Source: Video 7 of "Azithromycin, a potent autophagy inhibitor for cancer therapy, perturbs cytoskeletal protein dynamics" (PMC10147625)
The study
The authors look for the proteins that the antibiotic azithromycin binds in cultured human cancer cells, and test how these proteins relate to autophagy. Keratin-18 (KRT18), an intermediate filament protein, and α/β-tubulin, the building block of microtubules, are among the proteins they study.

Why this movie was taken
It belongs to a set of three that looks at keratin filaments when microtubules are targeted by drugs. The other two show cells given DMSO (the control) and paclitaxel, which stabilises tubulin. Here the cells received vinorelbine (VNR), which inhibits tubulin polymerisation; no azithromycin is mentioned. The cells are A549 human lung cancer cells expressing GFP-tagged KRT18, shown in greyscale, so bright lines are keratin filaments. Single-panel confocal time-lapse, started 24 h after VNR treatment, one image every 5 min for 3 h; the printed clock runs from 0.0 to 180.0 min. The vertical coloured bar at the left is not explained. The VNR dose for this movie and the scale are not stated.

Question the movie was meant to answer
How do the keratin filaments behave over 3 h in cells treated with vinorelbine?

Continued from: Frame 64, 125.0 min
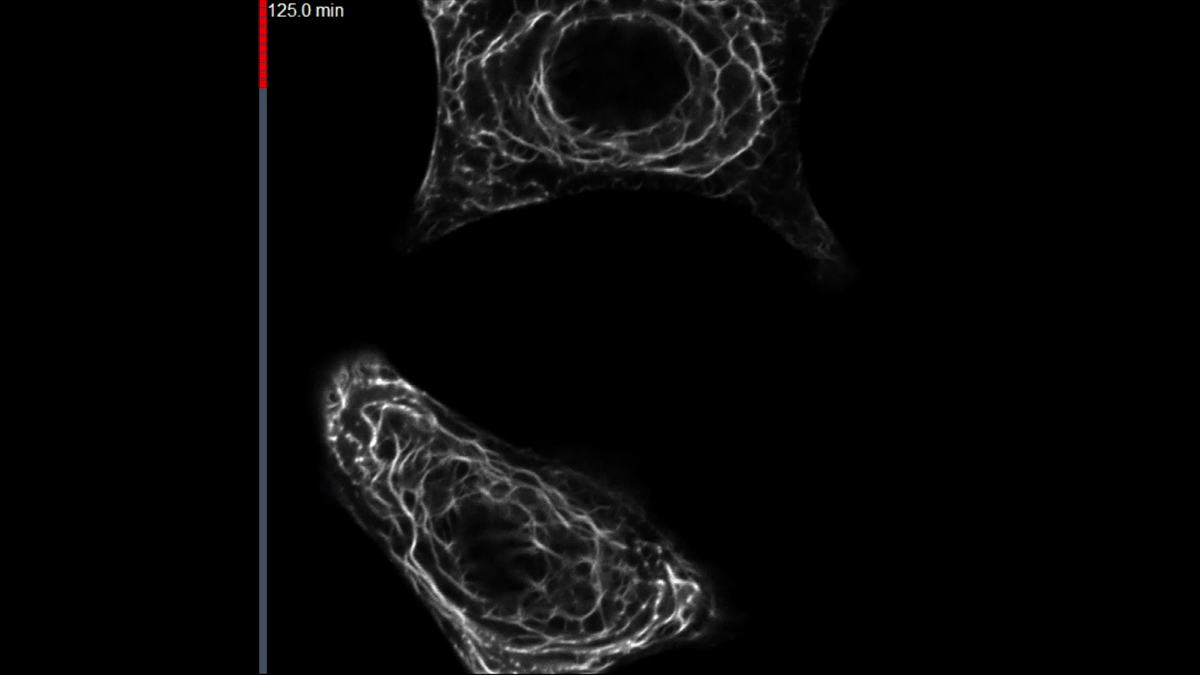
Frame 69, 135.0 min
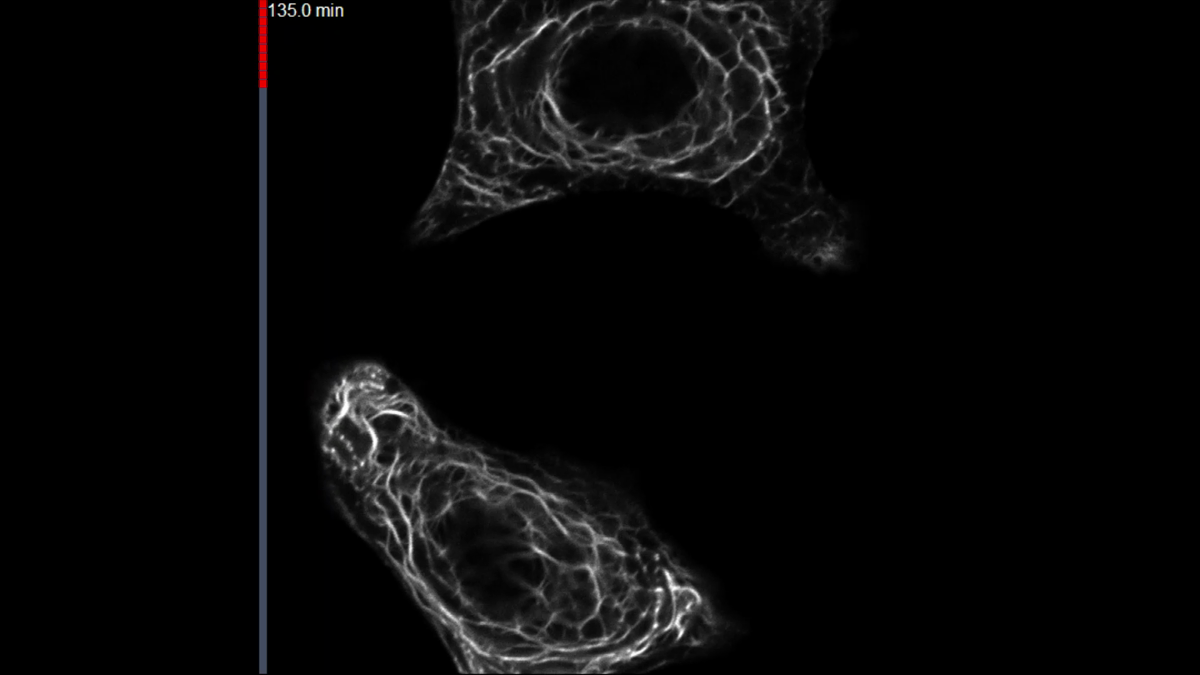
The elongated cell abruptly changes shape and keratin pattern at its tip, within the single step from 130 to 135 min. The two strands of the splayed, peaked cable bend and rearrange, fine filaments swirl above them, and one cable now appears linked to a thick bundle along the tip margin. Meanwhile the flank beside them draws in, setting the tip off as a rounded knob, and the hazy lobe shortens into a defined, dotted cap. The displaced margin makes local actomyosin constriction likely, sweeping existing filaments together, since 5 min seems short for building such thick bundles anew. A tip that thickens or tilts as it contracts would also bring a different layer of filaments into the optical section, so which bundles are newly gathered is uncertain. The nuclear mesh keeps its pattern.

The upper cell continues its swing away from the dotted corner: its trailing flank retracts, fastest by 130 min, and the nucleus and cage follow while the neighbour barely moves sideways. The corner tip stays nearly in place, probably still adhering, and its short KRT18 pieces become longer, near-parallel strands, as if aligned by tension. The opposite process broadens into a lobe with fine, sparse filaments and a brighter cluster at its tip, by assembly, inflow or refocusing.

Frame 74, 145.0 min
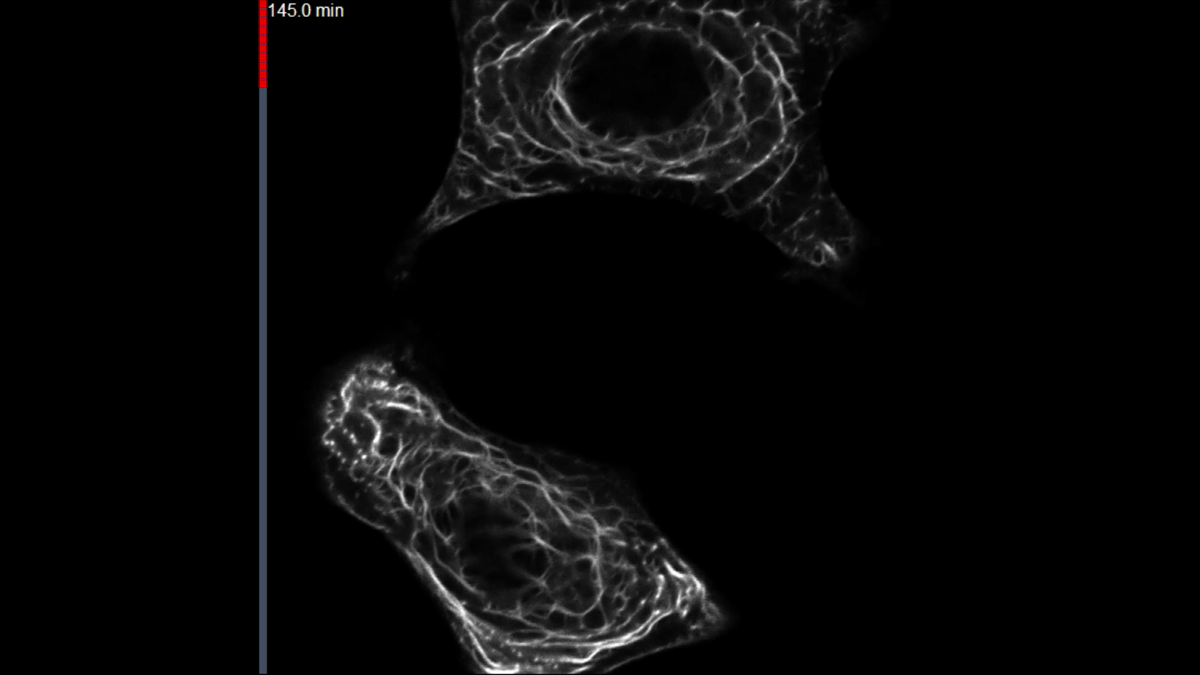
The elongated cell's tip loses much of the pattern seen at 135 min, while its rounded, constricted outline stays. By 140 min the swirl of filaments has gone and the thick tip-margin bundle has become a broken, dotted line, continuous only in part by 145 min; the arching cable again resembles its form before 135 min. So quick and partial a return suggests that a passing tilt or focus change exposed part of that pattern. On the flank away from the upper cell, the inner long cable through the neck ends in a stub by 145 min with a thin strand beyond it, while the outer cables fragment. Bundles farther back tighten into one cable, and the margin beside the gap bulges outward. Local slackening or severing in the neck with tension behind it could explain this, though cables rising out of focus would look similar. The facing flank shows the opposite: its wavy strands become longer and straighter, reaching the tip.

The upper cell keeps moving toward its broad process, nucleus and cage shifting mostly after 140 min and farther than the neighbour. Outer filaments realign obliquely toward that process, whose keratin cluster resolves into a small loop. The trailing corner narrows to a keratin-lined tail, as a still-adhering rear would. Faint signal appears beyond several tips at 145 min, so a focus shift may contribute.

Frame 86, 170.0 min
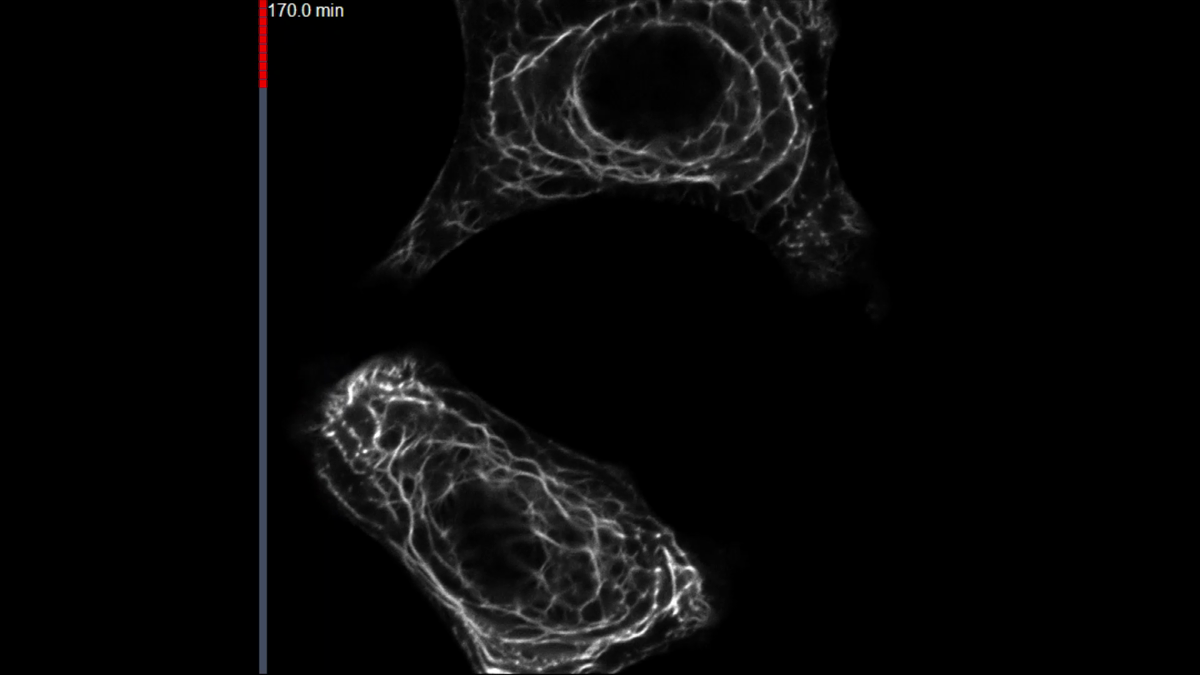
The upper cell now spreads at both ends rather than moving with one leading edge. Its nucleus and cage shift toward the broad process mainly before 155 min, then slow, while the neighbour hardly moves sideways. The trailing corner, which had drawn out into a tail, instead re-extends by 150 min as a faint tip and widens from 155 min, with splayed filaments filling it. The keratin cable along its concave edge ends up nearer the cage, leaving a sparse zone between, as if the network were being pulled apart between two adhesive ends. In the broad process, the keratin loop is lost by 150 min, and dots and short pieces are scattered through it, filling the advancing tip by 165-170 min; new particles, broken filaments or tilt could each explain them.

In the elongated cell, the cable on the flank away from the upper cell again runs unbroken through the neck by 150 min and is thick by 155-160 min. It reappears along the path of the thin strand left at 145 min, so it probably never fully separated and came back into focus, though relinking is possible. On the facing flank, the cable between tip and body thins gradually. The neck becomes less pinched, probably as local contraction eases, and the nuclear mesh persists.

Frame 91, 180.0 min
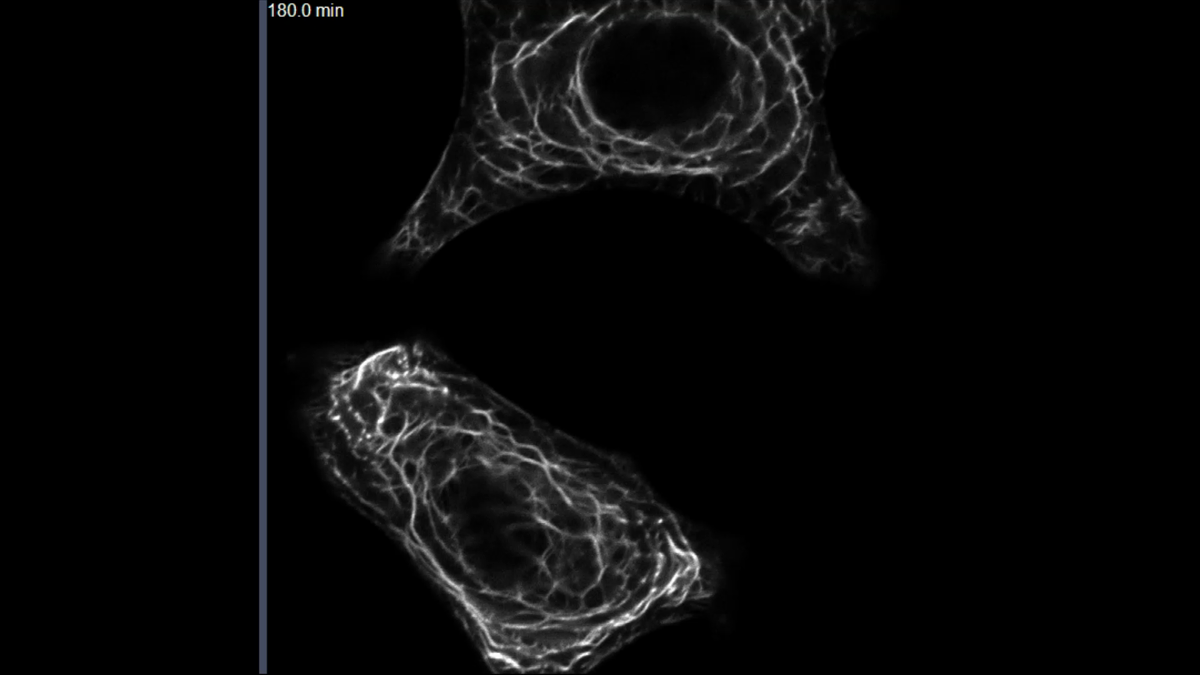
KRT18 in the upper cell's broad process changes from mostly dots to clustered, short wavy filaments, beginning by 175 min. Particles elongating and joining would look like this, so local assembly gains some support, though dots could also be filaments that tilted into the focal plane. The cage and nucleus shift mostly along with the neighbour, probably drift, so the cell has nearly stopped moving.

In the elongated cell, the frayed tip filaments give way, mostly after 175 min, to a bright, smooth arc along the margin, and bundles at the opposite end tighten into an angular band. Local actomyosin tension probably gathered existing keratin, with some focus change. The two flanks now differ: the cable facing the upper cell, already thinning, opens a gap by 180 min, while the cable on the other flank stays thick and unbroken from tip to body.

Over 3 h under vinorelbine, both cells keep a nuclear network while peripheral keratin changes and the upper cell's cage is carried back and forth largely intact. In the companion DMSO movie the filament pattern is rewritten much faster: small patches followed as they move match themselves only moderately after 5 min (correlation about 0.7), against 0.94 here and 0.92 under paclitaxel. Keratin here is therefore mobile but seems slow to reorganise, although each condition is only one field and the DMSO cells are brighter and denser. In HaCaT keratinocytes too, nocodazole alone did not make the keratin network retract (PMC7924876).

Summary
KRT18, with a type II keratin partner, forms a linked network: bundles caging the nucleus and a finer mesh toward the cell edge. After 24 h in vinorelbine, both cells keep this network for the next 3 h, and peripheral keratin changes most. The upper cell's nucleus and cage make a small move toward the broad process by 40 min (about a tenth of the nucleus's length), pause, travel about a third of that length toward the opposite corner at 70-105 min, then return by 155 min. The cell ends spread at both ends. Its corner holds a steady pattern of dots at 100-115 min, short linked filaments by 120 min and near-parallel strands by 135 min. In the elongated cell, the flank cables' thinning and breaks at 20-55 min recur in the same places, so they are probably focus changes. Its tip constricts abruptly at 130-135 min and gains a bright marginal arc by 180 min, while its nuclear mesh changes less. Actomyosin pulling on linked keratin probably drives much of this; neither force nor assembly was measured.

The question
Under vinorelbine, keratin stays filamentous and mobile, but its pattern changes slowly. The nuclear cage persists (compare 0, 100 and 180 min), and neither network collapses onto the nucleus or breaks up into dots. Compared with the DMSO movie, small patches of filaments stay far more recognisable: their match after 5 min is about 0.94, against 0.68 in DMSO and 0.92 in paclitaxel; after 20 min it is 0.81, 0.46 and 0.83. This agrees with the authors' caption that vinorelbine suppresses intracellular movement of GFP-KRT18, and refines it: whole cells and their cages still move, while filaments rearrange less within them. The comparison rests on one field per condition, and the DMSO cells are brighter and denser. A single optical section lets focus changes mimic breaks, joins and dots. Tubulin is unlabelled, so microtubule loss is assumed, and the first 24 h are unseen.

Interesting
1. The upper cell's cage swings one way and back with the nucleus. Microtubule loss may destabilise polarity: in breast cancer cells, nocodazole frees GEF-H1 from microtubules and activates RhoA (PMC7399486). I am confident of the large swing, not the cause, because the central DMSO cell's nucleus also wanders and turns back. Test: track many control and vinorelbine-treated cells, then add a ROCK inhibitor.

2. KRT18 dots in the spreading corner keep their arrangement for at least 15 min, then give way to linked filaments in one 5 min step as the cell pulls away. Anchored particles may join, or upright filaments may tilt into view. Confidence is good for the change, low for mechanism. Test: image z-stacks with photoconvertible KRT18 and labelled actin.

3. Neither cell rounds up for mitosis, and the upper cell's keratin-free region stays a single smooth oval. Vinca drugs often arrest dividing cells or leave multilobed nuclei, so these cells may not have entered mitosis, or the dose may be low. I am unsure: nuclei are unlabelled, and the elongated cell's outline is unclear. Test: label DNA and tubulin, and follow cells from drug addition.

